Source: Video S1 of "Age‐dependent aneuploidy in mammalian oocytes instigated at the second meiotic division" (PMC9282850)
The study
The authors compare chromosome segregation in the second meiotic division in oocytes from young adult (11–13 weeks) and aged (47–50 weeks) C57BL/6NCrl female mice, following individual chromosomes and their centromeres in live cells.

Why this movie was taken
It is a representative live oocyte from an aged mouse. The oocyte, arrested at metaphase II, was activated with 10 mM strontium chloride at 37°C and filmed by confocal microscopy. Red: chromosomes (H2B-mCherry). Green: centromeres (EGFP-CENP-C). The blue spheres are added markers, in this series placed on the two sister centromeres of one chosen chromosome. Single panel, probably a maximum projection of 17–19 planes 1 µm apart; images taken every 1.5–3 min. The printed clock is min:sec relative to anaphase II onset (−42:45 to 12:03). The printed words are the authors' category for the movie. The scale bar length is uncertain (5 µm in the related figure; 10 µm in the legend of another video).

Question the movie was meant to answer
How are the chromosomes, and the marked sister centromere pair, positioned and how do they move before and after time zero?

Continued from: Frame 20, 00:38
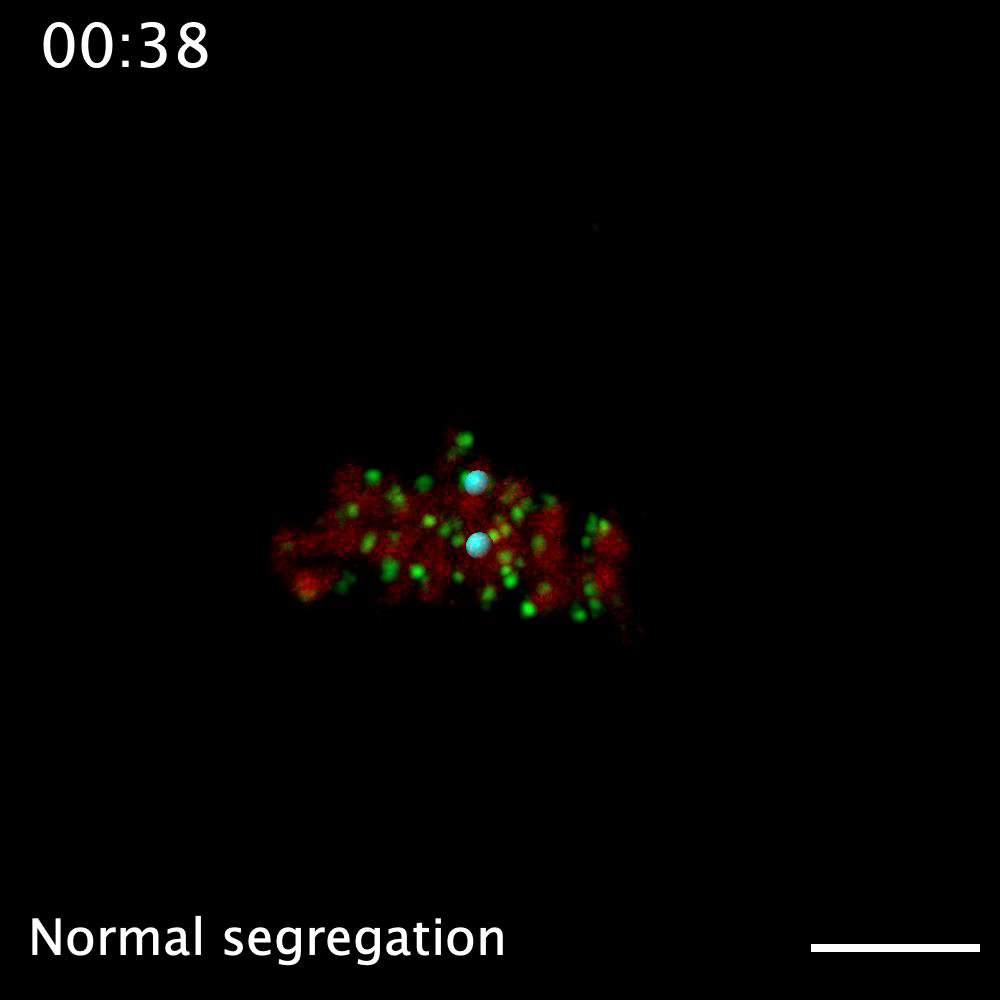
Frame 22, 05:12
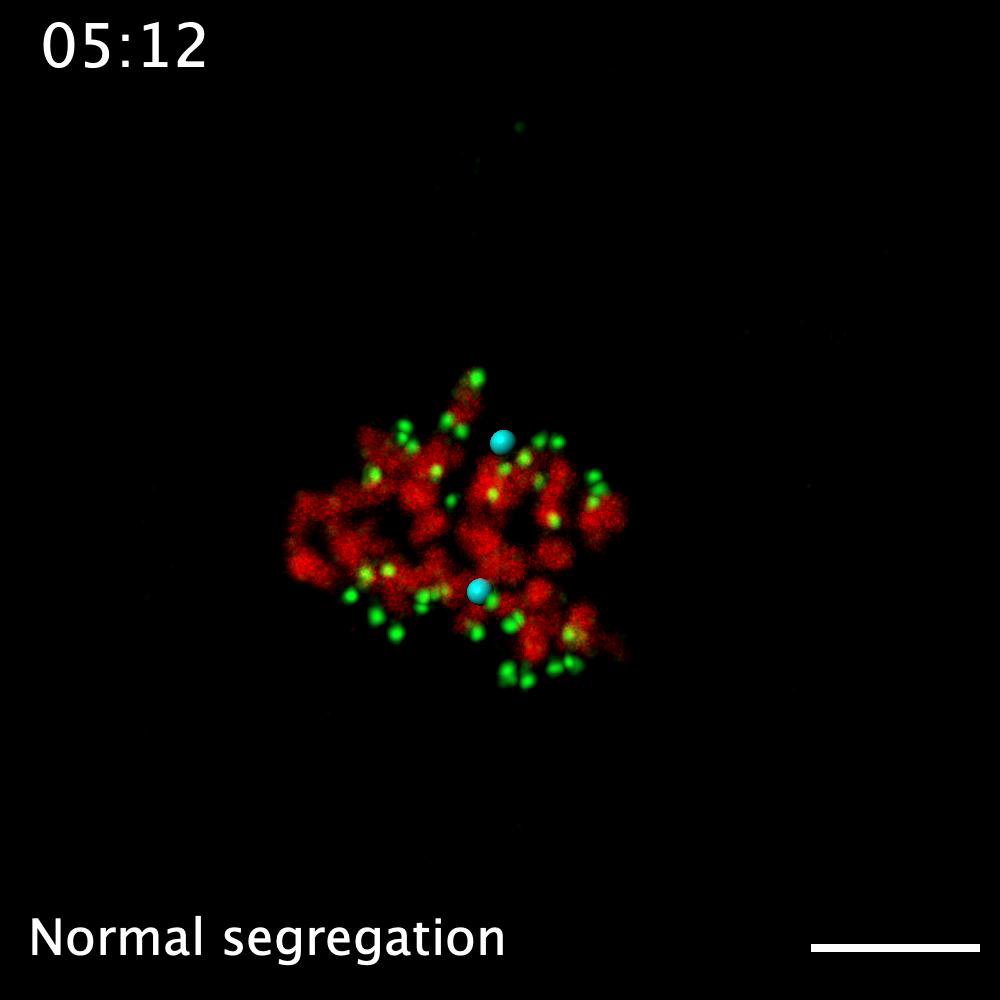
Anaphase II is now plainly under way: the sisters have lost their linkage, and the spindle is pulling them apart. The marked CENP-C pair widens by over a third by 02:55, then much faster, reaching about 2.4 times its 00:38 spacing. This one-way increase far exceeds the earlier stretch and recoil, and fits separase having cut pericentromeric Rec8.

By 05:12, most CENP-C foci lie toward opposite outer faces, with chromatin trailing between them, as expected when kinetochores lead and arms drag. The sets part unevenly: chromatin still connects them at the former outlier's edge, while the opposite edge has opened. These contacts may be overlapping arms, since clearance is incomplete. A few foci remain between the sets, too early to call laggards.

The jutting chromatin did not hold its lead: its focus is nearly level with the nearby marked sister at 02:55, then moves well ahead, probably a chromatid pulled centromere-first. The marked axis turns by about ten degrees, but in the opposite direction to the swing just before onset. The plate is therefore rocking rather than turning steadily, and it is too early to call this the spindle rotation of anaphase.

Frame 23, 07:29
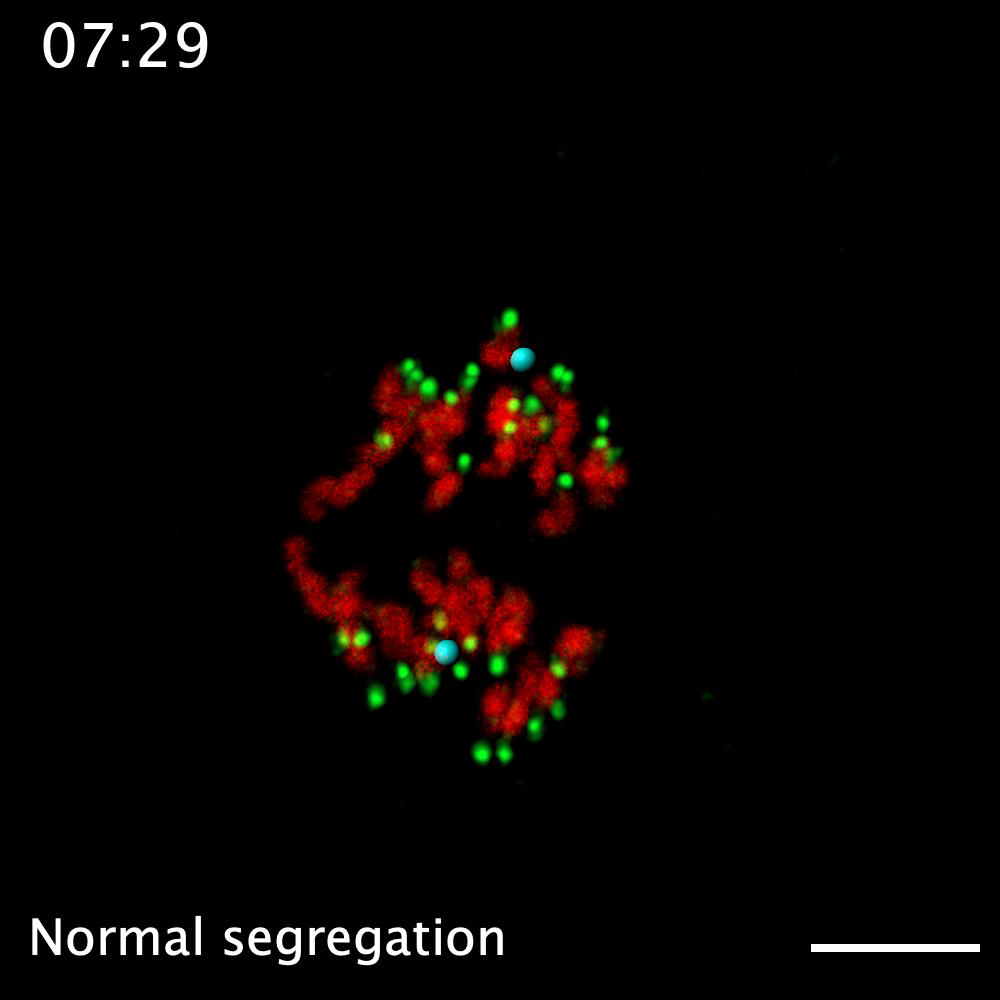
The two sister sets have now fully separated in this view, as spindle forces carry the unlinked chromatids toward opposite poles. The marked CENP-C pair doubles its spacing in just over two minutes, each sister travelling with its own set. Kinetochore microtubules are probably shortening while the spindle elongates, but with the poles unlabelled I cannot separate the two contributions.

A chromatin-free gap crosses the former plate. The last contact, at the former outlier's edge, has resolved into two long arms whose tips face each other across the gap. They were probably overlapping or briefly entangled arms, perhaps finally freed by topoisomerase II, rather than a lasting bridge.

Two CENP-C foci that sat between the sets move poleward with one of them, though they stay behind its leading centromeres. They are therefore trailing, not stranded. The jutting chromatid still leads, but the nearby marked sister is catching up. Both sets shift sideways in opposite directions, so the marked axis tilts several degrees more, consistent with continued spindle rotation.

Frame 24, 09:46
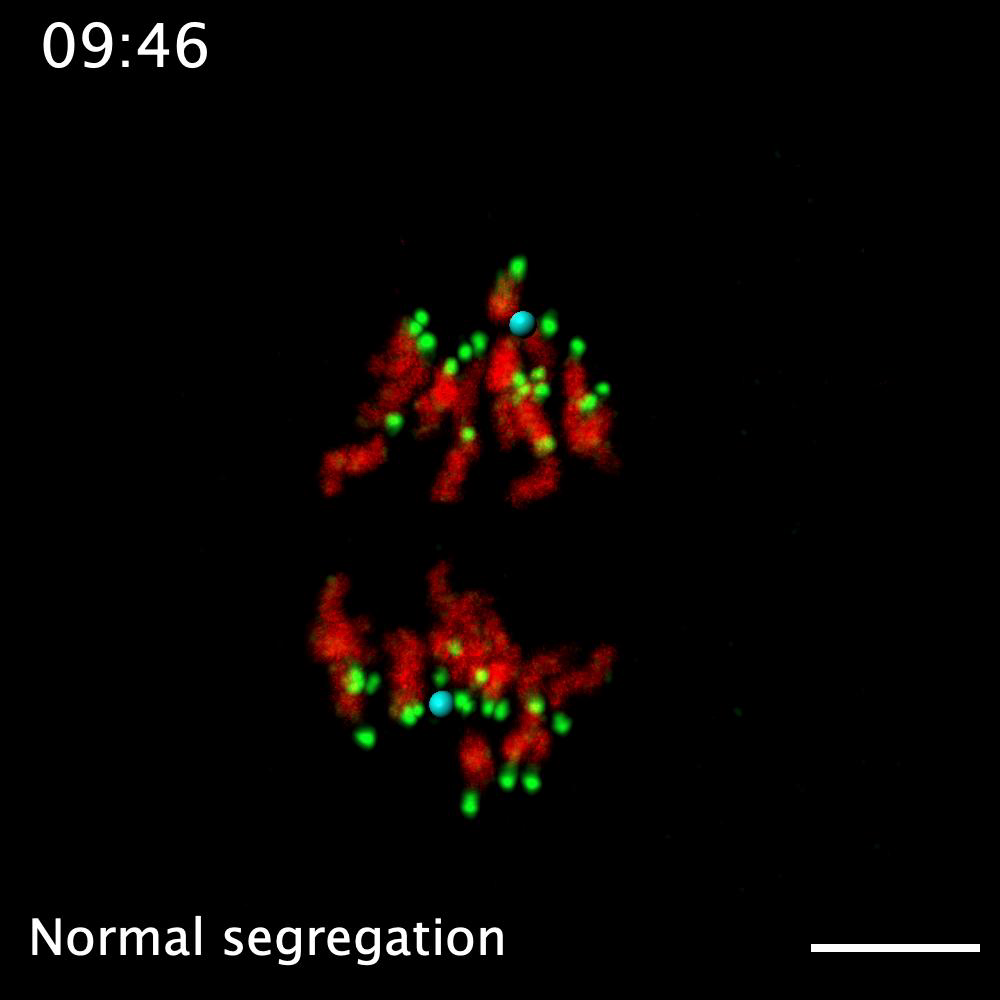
The spindle is still carrying the two sister sets apart in late anaphase II, but more slowly. The marked CENP-C pair widens by a little over a quarter, covering just over half the distance it gained in the previous, equally long interval. Kinetochores may be nearing the poles, leaving spindle elongation to do more of the work, though unlabelled poles leave this a guess.

Both chromatid sets narrow slightly into wedges, with most centromeres toward the outer faces and arms trailing inward, as expected when kinetochore microtubules converge on poles. The two long arms at the former outlier's edge have drawn well apart with no H2B-mCherry thread between them, supporting a transient contact over a lasting bridge.

The trailing CENP-C foci keep moving poleward with their set, so none is stranded. The jutting chromatid lengthens its lead, so the marked sister did not keep catching up as I suggested. The opposite set now also has one chromatid running ahead of its neighbours, so uneven advance is not confined to one pole. The marked axis tilts back by nearly three degrees, so the rotation has largely paused.

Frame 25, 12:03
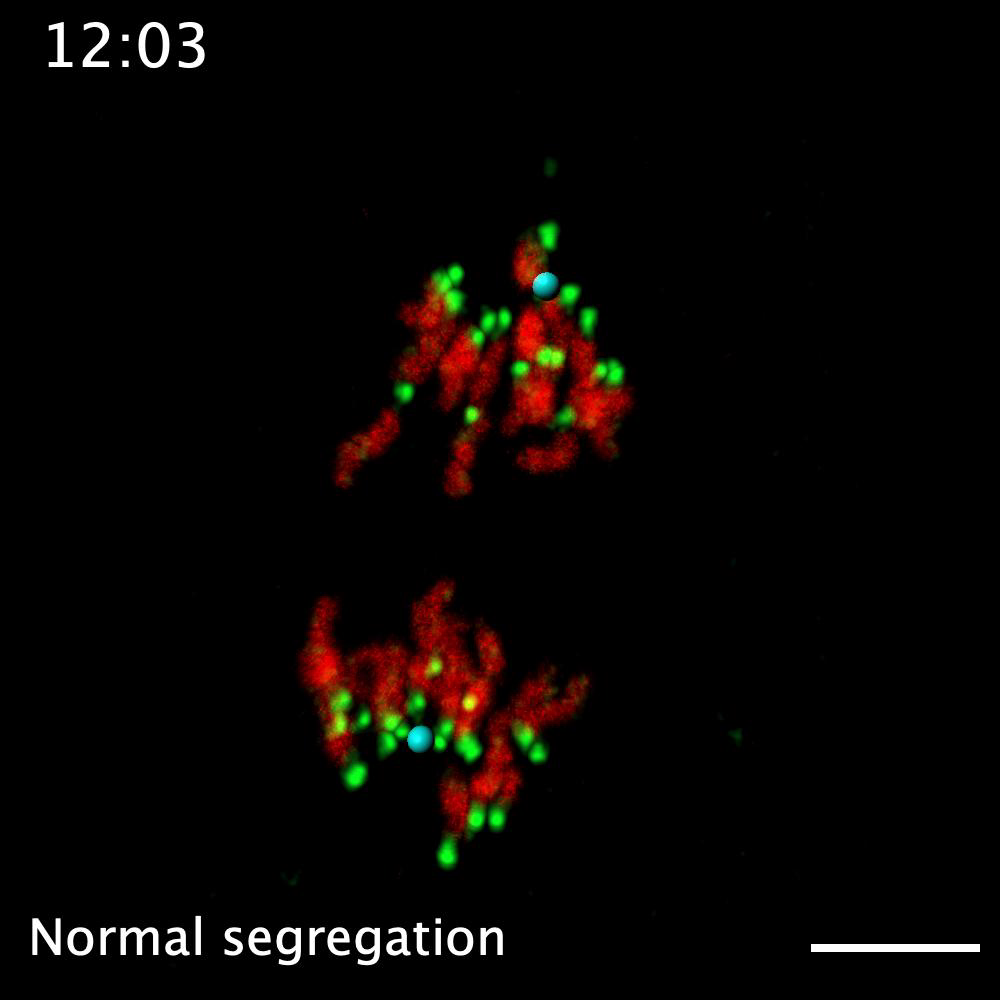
At 12:03 the oocyte is still in late anaphase II, with its sister sets moving apart and no sign of chromatin rounding up into nuclei. The marked CENP-C pair widens by about a fifth, gaining nearly the same distance as in the previous interval, so the slowing has levelled off.

The gap between facing arm tips grows only about a third as much, and both sets lengthen along the spindle axis. Kinetochores are therefore drawing out trailing arms, whereas spindle elongation alone would carry each set more as a block. This weakens my guess that elongation had taken over; probably both contribute.

The rearmost CENP-C foci move poleward more slowly than the marked sisters but remain with their sets, and no H2B-mCherry thread crosses the gap. The faint new focus beyond one set lacks visible chromatin, so it is probably not a stray chromatid. The marked axis tilts about three degrees, indicating little further rotation. Despite maternal age, the marked sisters stayed paired until anaphase and then parted cleanly.

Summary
At metaphase II, microtubules pull sister kinetochores toward opposite poles while centromeric Rec8 cohesin holds the sisters together. From -42:45 to about -01:39 this oocyte stayed in that state. The marked CENP-C pair widened and narrowed reversibly with no clear net gain, through stretch, changing tilt or both. Meanwhile chromosomes shifted sideways, an outlier joined its neighbours by -38:11, and the plate tightened by -06:13.

From other work, strontium-triggered calcium frees APC/C, which activates separase to cut Rec8; none of these molecules was seen here. Around 00:38 the marked pair began to widen, and by 05:12 its spacing far exceeded any earlier stretch. Most centromeres led and arms trailed. Both sets had cleared each other by 07:29, slowed by 09:46 and were still separating at 12:03, with the marked sisters over eight times further apart than at -06:13. The recording continues to 34:53: spacing peaks at about fourteen-fold (32:36), while trailing arms are drawn in and each set becomes a compact mass. Kinetochore pulling and spindle elongation probably both contributed, but poles and microtubules were unlabelled.

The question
The movie answers this clearly for the marked pair and partly for the whole complement. Before time zero the marked sisters sat mid-plate, one on each side of the equator, roughly along the presumed spindle axis (-42:45, -26:46, -06:13). This suggests biorientation but does not show attachment. Afterwards they moved in opposite directions, each with its own set (05:12, 07:29, 12:03). The other chromosomes formed a shifting plate, then two sets with no visible stranded chromatid or lasting bridge, which supports the authors' category. The same labels do reveal a trailing chromatid and chromatin stranded between the sets in other oocytes of this study, so their absence here means something. Nearly twenty CENP-C foci can be resolved in each set around 07:29 to 09:46, close to the twenty expected, but overlap prevents me from pairing or counting every sister, so equal numbers are unproven. One aged oocyte cannot show an age effect.

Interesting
1. Centromeres advance unevenly: chromatin juts out before anaphase, falls level with the marked sister at 02:55, then a chromatid there leads to 12:03. By 09:46 the opposite set has a leader too, while other foci trail within their sets. Kinetochore pulling may vary, or trailing centromeres may be merotelic; in other mouse oocytes over a fifth of metaphase II attachments are merotelic or lateral, yet under 1% of chromosomes lag (PMC6680117). The unevenness is clear, the cause uncertain. Three-dimensional tracking with labelled microtubules and cold-stable fibre staining would test this.

2. Chromatin parts last at the former outlier's edge (05:12), resolving into facing arms by 07:29. Residual DNA entanglement is possible, but simple overlap is equally plausible. Finer z-sampling, ultrafine-bridge staining and acute topoisomerase II inhibition could distinguish them.

3. The marked axis rocks with the plate: it turns about thirty degrees between -29:03 and -15:21, swings back more than twenty by 00:38, then turns again in the first direction, about sixteen degrees by 12:03 and roughly thirty more by 34:53. The late turn fits spindle rotation after anaphase onset (PMC8448345). The earlier swing and return are less typical: in two other oocytes of this study the plate stays within about six degrees before onset. Spindle rocking or whole-oocyte drift could cause it, and my confidence in either is low. Imaging poles and cortex together, with and without actin inhibition, would test it.

